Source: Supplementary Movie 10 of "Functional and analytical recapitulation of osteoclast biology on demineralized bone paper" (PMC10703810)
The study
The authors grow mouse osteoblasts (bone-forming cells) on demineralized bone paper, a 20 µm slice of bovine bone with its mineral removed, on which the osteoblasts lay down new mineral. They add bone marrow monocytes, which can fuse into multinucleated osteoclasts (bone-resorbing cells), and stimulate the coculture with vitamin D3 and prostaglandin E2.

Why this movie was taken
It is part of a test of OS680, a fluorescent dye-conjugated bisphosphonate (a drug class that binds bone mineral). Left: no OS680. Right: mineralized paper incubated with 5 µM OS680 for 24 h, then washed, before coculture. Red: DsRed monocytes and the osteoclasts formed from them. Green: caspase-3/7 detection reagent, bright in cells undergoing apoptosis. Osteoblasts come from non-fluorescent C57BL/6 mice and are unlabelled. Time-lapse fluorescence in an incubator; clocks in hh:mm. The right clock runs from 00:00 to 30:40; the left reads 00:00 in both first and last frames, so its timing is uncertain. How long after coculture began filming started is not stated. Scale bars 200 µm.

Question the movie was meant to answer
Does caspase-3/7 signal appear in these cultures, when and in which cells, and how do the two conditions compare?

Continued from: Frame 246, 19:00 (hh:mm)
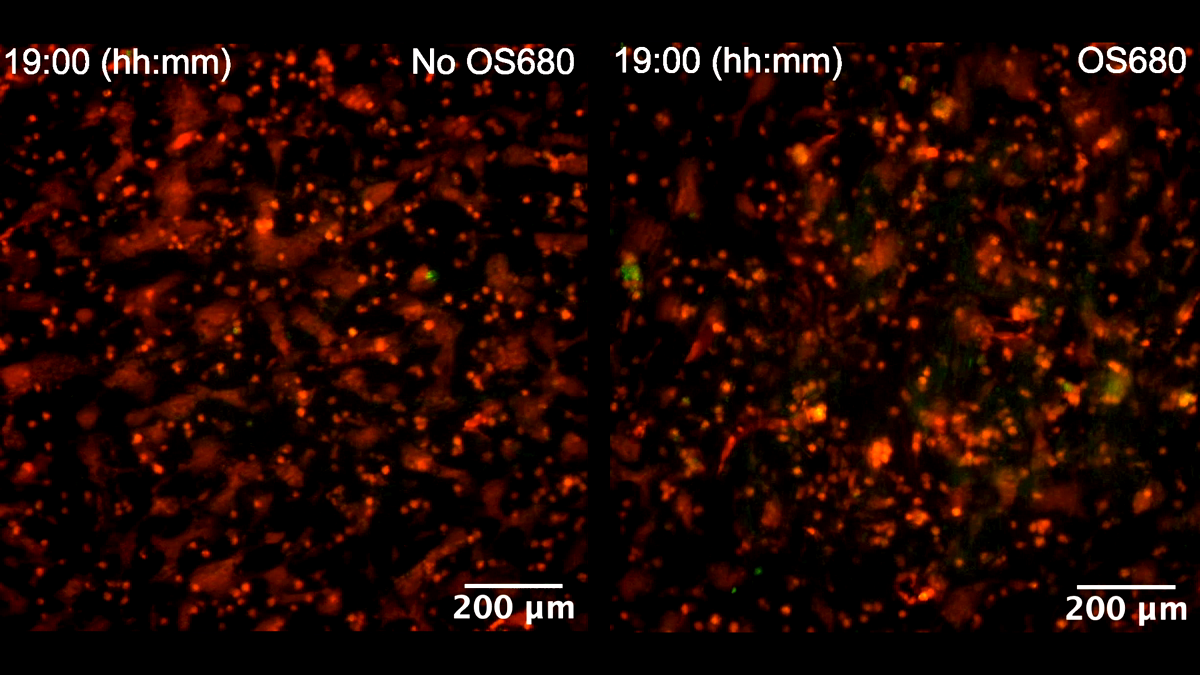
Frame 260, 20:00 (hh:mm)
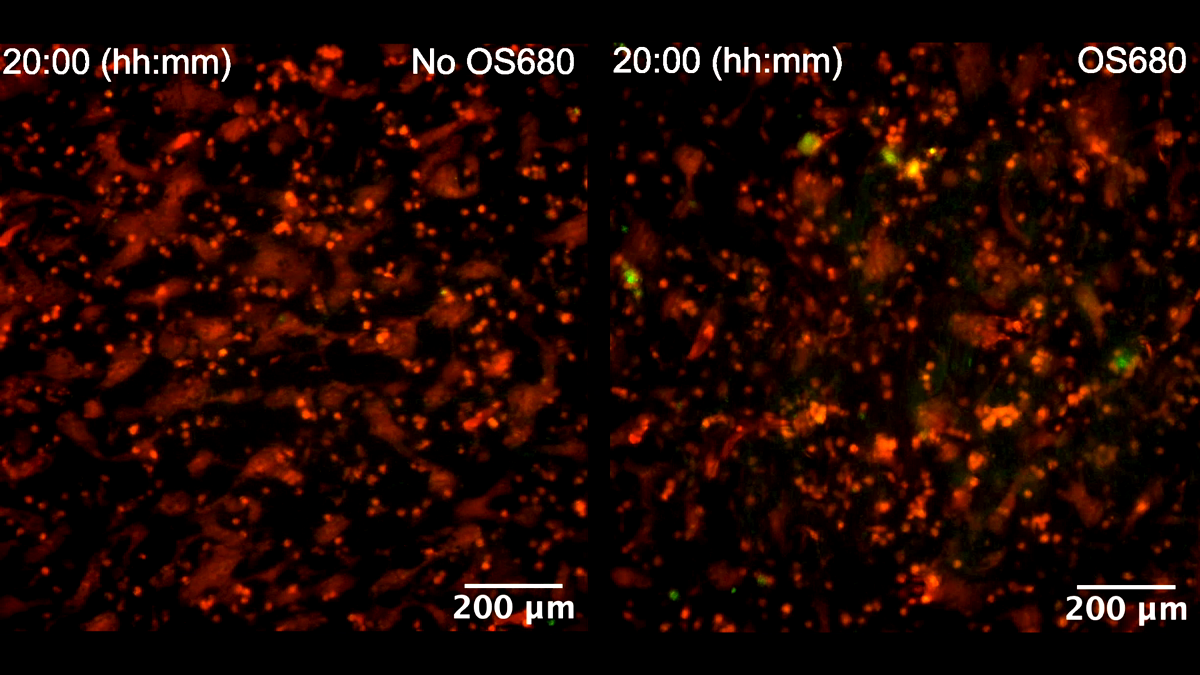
With OS680, another group of DsRed cells enters apoptosis, so the clearance-dominated phase I described at 19:00 was brief. The broad cell with diffuse caspase-3/7 signal was indeed dying: it compacts and brightens by 19:20, loses most of its DsRed by 19:40, and is a shrinking, speckled remnant by 20:00. A compact cell in the upper field, still mostly DsRed at 19:00, turns positive by 19:20 and strongly so by 20:00, keeping some DsRed. Two neighbouring bodies to its right gain signal at 19:40 and are strongly positive by 20:00. These repeated waves probably reflect cells reaching a toxic drug load at different times.

Without OS680, the caspase speck separates from the rounded DsRed cell by 19:20, overlaps a DsRed cell's edge by 19:40 and is a tiny mixed spot by 20:00. This favours a small corpse being engulfed over death of the larger cell. Nearby, a hooked osteoclast-like sheet gathers, then spreads broadly by 20:00, still caspase-negative.

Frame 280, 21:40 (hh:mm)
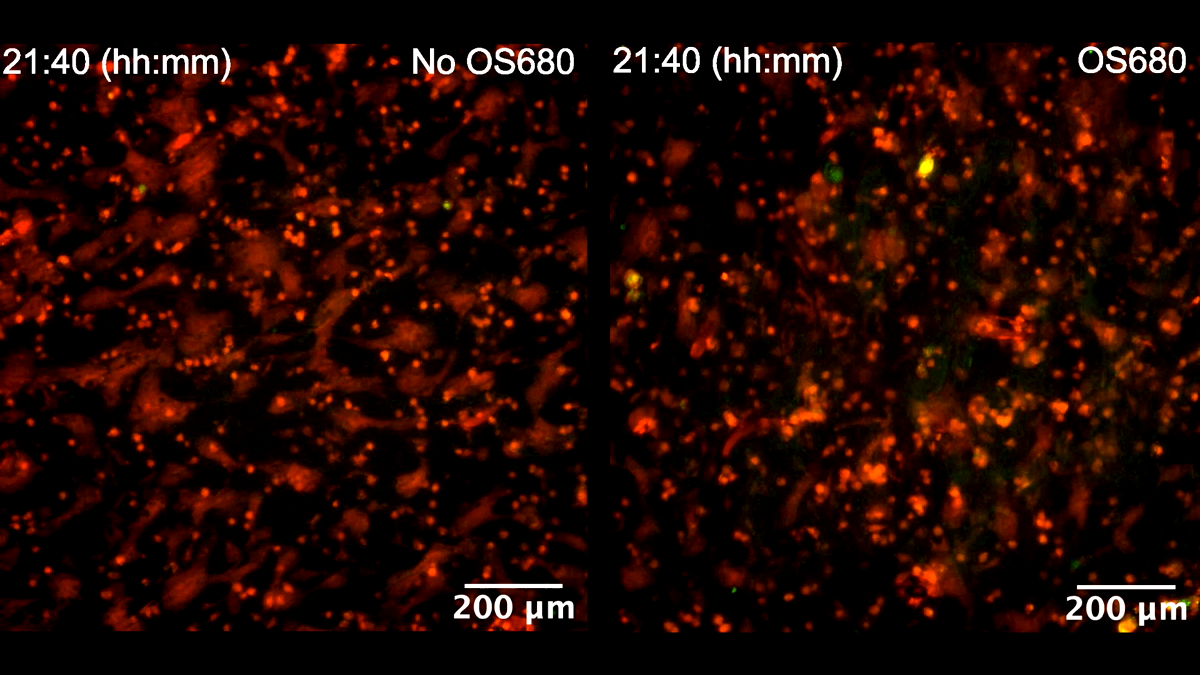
With OS680, the cells that turned caspase-3/7-positive by 20:00 now lose integrity or are cleared, at very different rates. The compact upper cell keeps some DsRed at 20:20, has lost nearly all of it by 20:40, then its caspase signal dims through 21:40. Of the two bodies to its right, one is largely DsRed-depleted by 20:20, but DsRed covers its position at 21:00 and its caspase signal is gone by 21:20, which fits engulfment by a neighbour. The other holds DsRed and is compact and very bright at 21:40, so its membrane is probably still intact. The speckled remnant on the right mixes with DsRed from 20:20 and is no longer distinct by 21:40. New positive material appears only at the lower right edge.

Without OS680, the broad central sheet stretches by 20:40, then rounds by 21:20, while a branched neighbour extends a long, curved arm. Both stay caspase-negative; only small specks appear, so active remodelling continues with little death.

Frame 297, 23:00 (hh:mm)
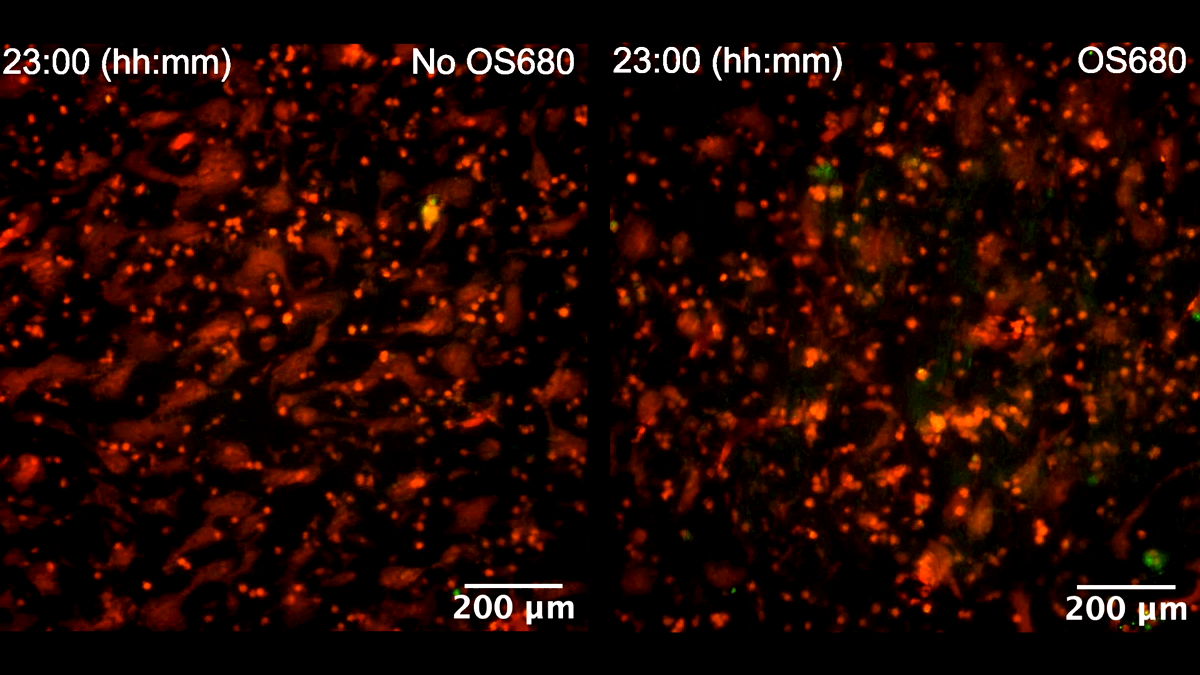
Without OS680, a larger DsRed cell now appears to enter apoptosis, so death there is no longer limited to the specks I described. A compact DsRed body, tens of micrometres across, appears beside a caspase-3/7 speck by 22:00. Caspase signal then spreads through it by 22:40, and it is strongly positive and narrower by 23:00 while still holding DsRed. An engulfed corpse could contribute, but signal across the whole body favours the cell's own death, probably ordinary osteoclast or monocyte turnover. Its neighbours keep elongating and spreading, caspase-negative.

With OS680, death remains more frequent. The bright upper body loses DsRed between 21:40 and 22:20, mixes with DsRed by 22:40 and is a faint remnant by 23:00, consistent with quick clearance after membrane failure. Near the lower right corner, one cell goes from mostly DsRed at 22:00 to caspase-positive and DsRed-depleted by 22:20. A second, at the bottom edge, keeps DsRed until 22:20 and loses it by 22:40. The older DsRed-depleted upper corpse persists, now with small DsRed cells against it.

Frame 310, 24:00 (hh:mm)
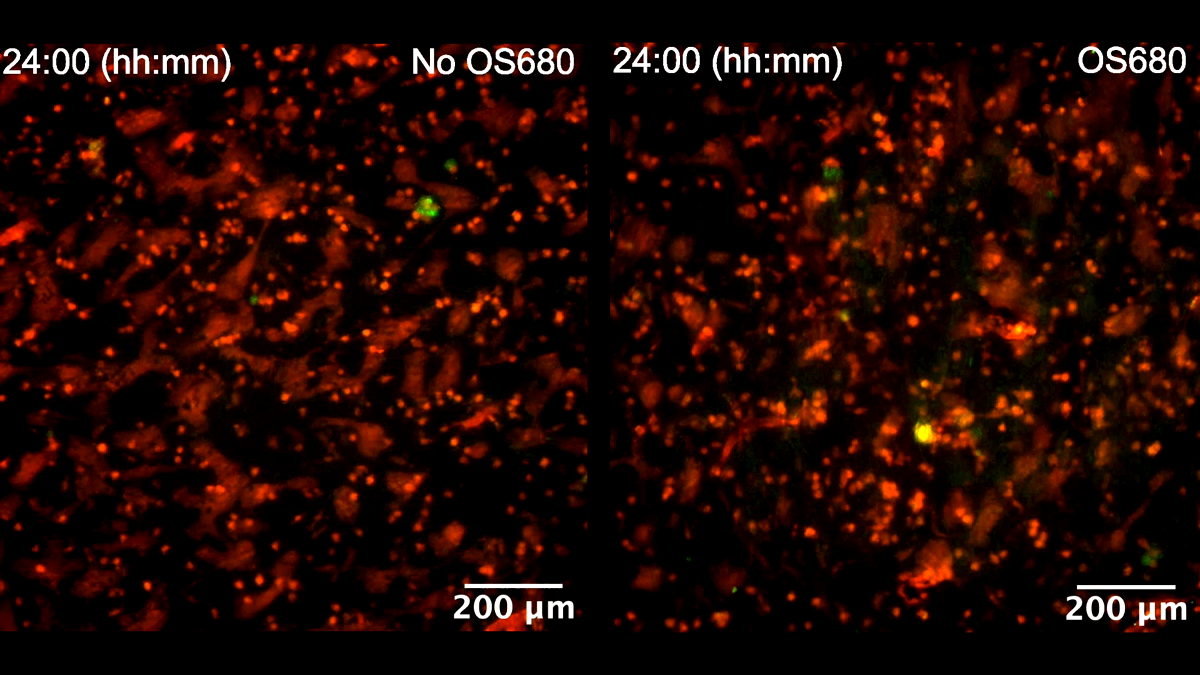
The larger cell dying without OS680 now completes the same sequence seen with the drug. It is compact and filled with both DsRed and caspase-3/7 signal at 23:20, still holds DsRed at 23:40, and by 24:00 is a speckled, caspase-positive corpse with little DsRed. Its membrane therefore probably failed a little over an hour after activation, which strengthens the case for its own death over an engulfed corpse. The caspase channel drops out across the upper part of this culture at 23:40, so its absence there is not recovery. A smaller neighbour, mixed at 23:20, is also DsRed-depleted by 24:00. Toward the upper left, DsRed bodies draw into one compact clump by 23:20, which is patchily caspase-positive by 24:00 and may be another death. Nearby osteoclast-like cells keep migrating, one drawing out a long, thin tail.

With OS680, a cell in the central cluster gains diffuse caspase signal by 23:20, remains broad at 23:40 and compacts into a very bright, DsRed-retaining body by 24:00. Activation before contraction fits caspase-driven actomyosin tension. Older corpses in the upper field and lower right shrink or fade.

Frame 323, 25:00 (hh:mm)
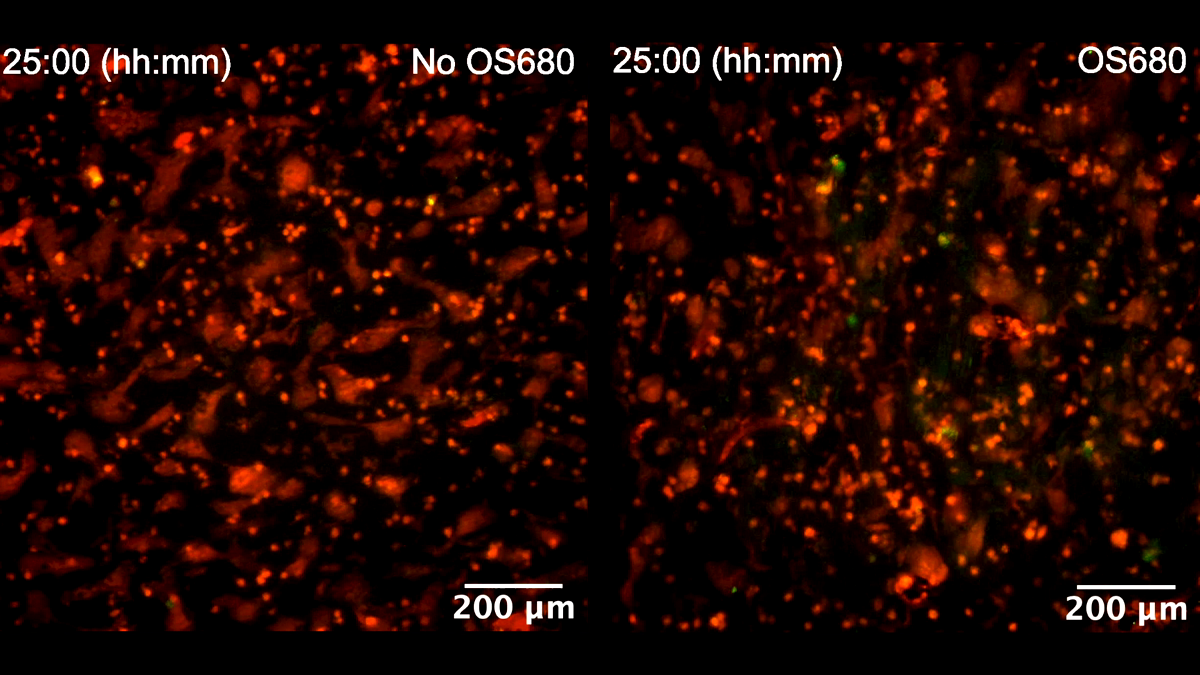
With OS680, corpse clearance dominates this hour, while the culture without the drug both clears one corpse and gains another caspase-3/7-positive body. With OS680, the very bright central cell has lost nearly all its DsRed by 24:20, about an hour after diffuse caspase signal first appeared, so its membrane probably failed soon after it contracted. Its caspase-positive remnant shrinks by 24:40 and is only faint, among DsRed cells, by 25:00. The older upper corpse persists, and the DsRed body against it carries mixed signal by 25:00, which could be engulfed material or early death. Elsewhere only small specks appear, with no clear new death of a large cell.

Without OS680, the DsRed-depleted corpse mixes with DsRed again by 24:20 and is a tiny mixed spot by 25:00. DsRed cells probably engulfed it, so local clearance works about as fast here as with the drug. Toward the upper left, the patchily positive clump, about 35 µm across, becomes strongly positive with DsRed at 24:20 and is a smaller mixed body by 25:00; it never passes through a clean DsRed-free stage, so own death and engulfed material both fit. The long-tailed cell withdraws its tail by 24:20, and nearby osteoclast-like cells keep stretching or rounding, caspase-negative, consistent with continued migration.

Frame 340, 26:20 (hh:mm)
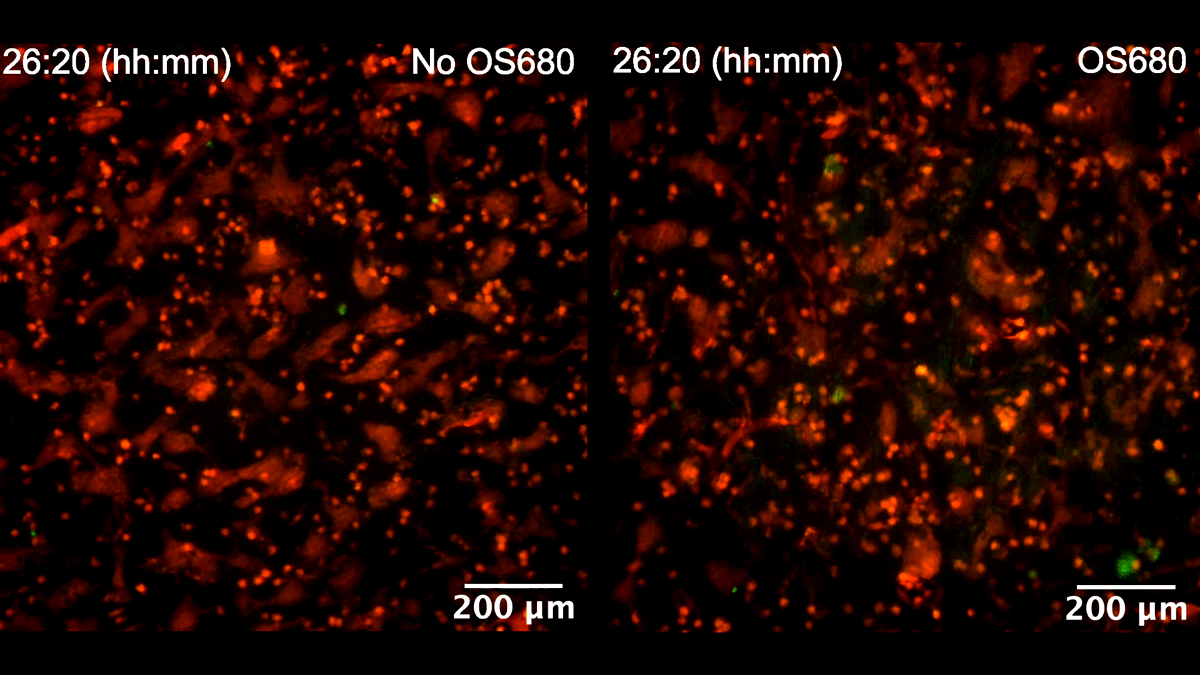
With OS680, another DsRed cell dies while clearance continues around it. Near the lower right corner, beside older corpse fragments, a compact body that is mostly DsRed at 25:00 gains caspase-3/7 signal by 25:20, is patchily mixed at 25:40, and is strongly positive with little DsRed by 26:00. Its membrane therefore probably failed within about 40 minutes of activation, among the faster deaths here. In the upper field, the mixed body beside the old corpse broadens and dims without a bright caspase phase, which favours engulfed material over its own death, though not decisively. A small positive spot appears among DsRed cells left of centre by 26:00.

Without OS680, a rounded osteoclast-like cell flattens into a thin sheet by 25:20, and another trails a thin tail at 25:40, then becomes hooked by 26:20. Both stay caspase-negative, as expected of migrating cells. The upper-left mixed remnant is no longer distinct by 25:20, consistent with clearance. A new small caspase spot, distinct by 26:00, lacks DsRed, so its parent cell, osteoblast or monocyte, is unknown.

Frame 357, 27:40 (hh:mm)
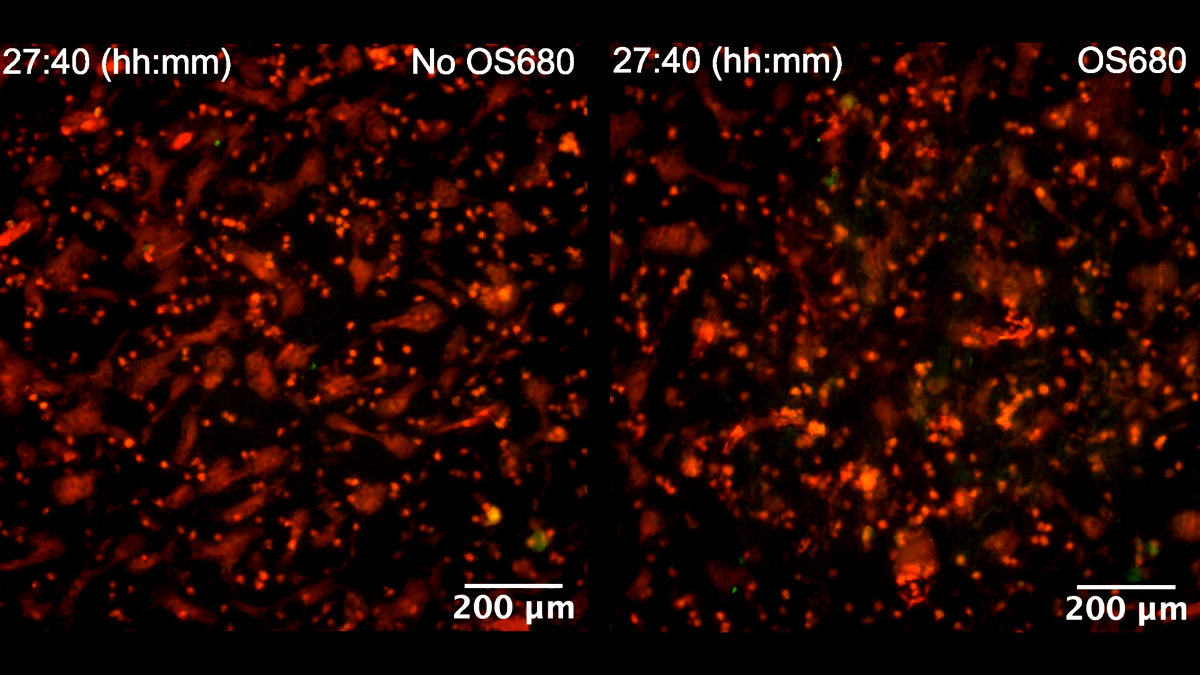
Without OS680, two more DsRed cells appear to die, while the drug-treated culture mainly clears its dead. At the lower right, near the scale bar, two neighbours are compact and bright by 26:40. One gains caspase-3/7 signal by 27:00 and still holds DsRed at 27:40, while a caspase-positive body with little DsRed lies near the other's earlier position, probably that cell after membrane failure. Background turnover therefore now includes several DsRed cells, though over the whole movie death remains commoner with OS680. Elsewhere, a small body on a broad sheet shows mixed signal at 26:40 and is no longer distinct by 27:20, while the sheet survives. Another spread cell holds a small mixed spot at 27:40. Both could be engulfed corpses, but overlap is possible.

With OS680, the lower-right corpse fragments by 27:00 and is faint by 27:40, and the persistent upper corpse shrinks. The spot left of centre also disappears, and only a small, diffuse mixed body appears near the top edge, with no clear large-cell death.

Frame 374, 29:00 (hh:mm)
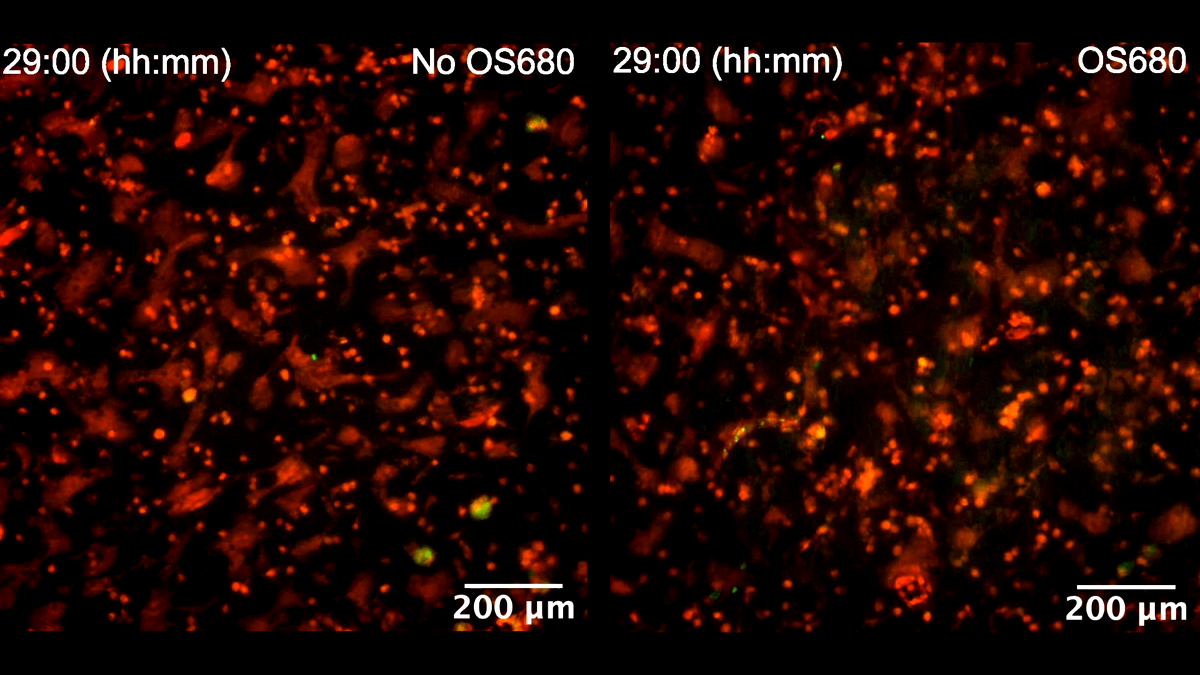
Without OS680, DsRed cells keep dying one by one, and this culture now has more new deaths than the drug-treated one. A compact cell near the upper right edge, still mainly DsRed at 27:40, is caspase-3/7-positive by 28:00 and has lost most of its DsRed by 28:40. It is a smaller, mixed spot by 29:00, which fits a neighbour starting to engulf it. At the lower right, DsRed covers the depleted corpse's position by 28:40, probably clearance again. The body beside it stays positive and a third becomes positive by 29:00; the caspase channel drops out in that area at 28:20, so its timing is uncertain. This is probably ordinary turnover of short-lived osteoclasts, as most neighbours keep reshaping without signal.

With OS680, the upper corpse fades and the lower-right fragments linger. Caspase specks line a curved DsRed process left of centre, either engulfed debris or a fragmenting cell. With no clear large-cell death, the most drug-loaded cells may already be gone.

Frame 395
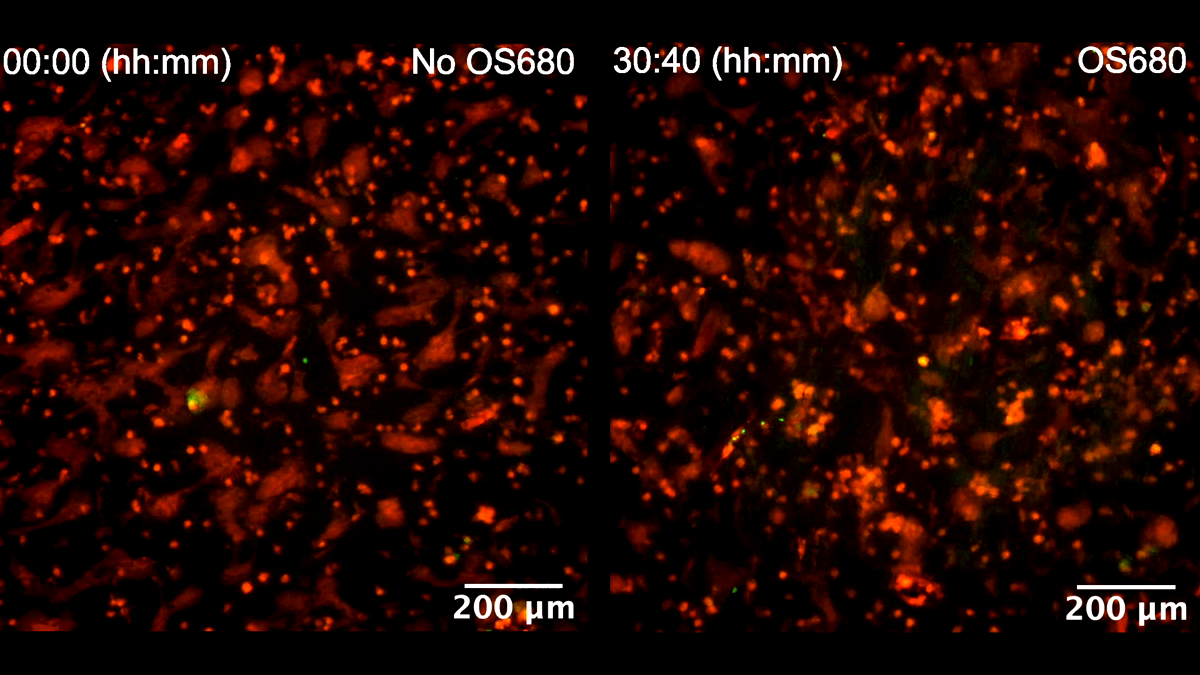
Without OS680, background turnover continues through both death and clearance. At the lower right, the larger caspase-3/7-positive body loses its DsRed by 29:20. DsRed covers its position from 29:40, and its caspase signal is gone by 30:20, which fits engulfment within about an hour. Its neighbour dwindles to specks, and the upper-right corpse is gone by 29:20. Left of centre, a compact DsRed body that is only weakly positive at 29:00–29:20 strengthens from 29:40 and is broader and patchily positive by 30:40. It is probably dying, though its contact with a broad cell leaves engulfment possible. Small mixed bodies also collect in a DsRed cluster at the lower field edge. That culture's 00:00 stamp is a clock error, since its cells continue directly from 30:20.

With OS680, the curved process loses DsRed until separate caspase specks remain, favouring a fragmenting cell or dispersing debris. Only small new positive bodies appear, and some broad cells survive.

Overall, OS680 brings earlier and more frequent death, chiefly of larger DsRed cells, but untreated cells later die too. Selective osteoclast killing by resorbed drug is plausible, but neither uptake nor osteoblast fate is shown.

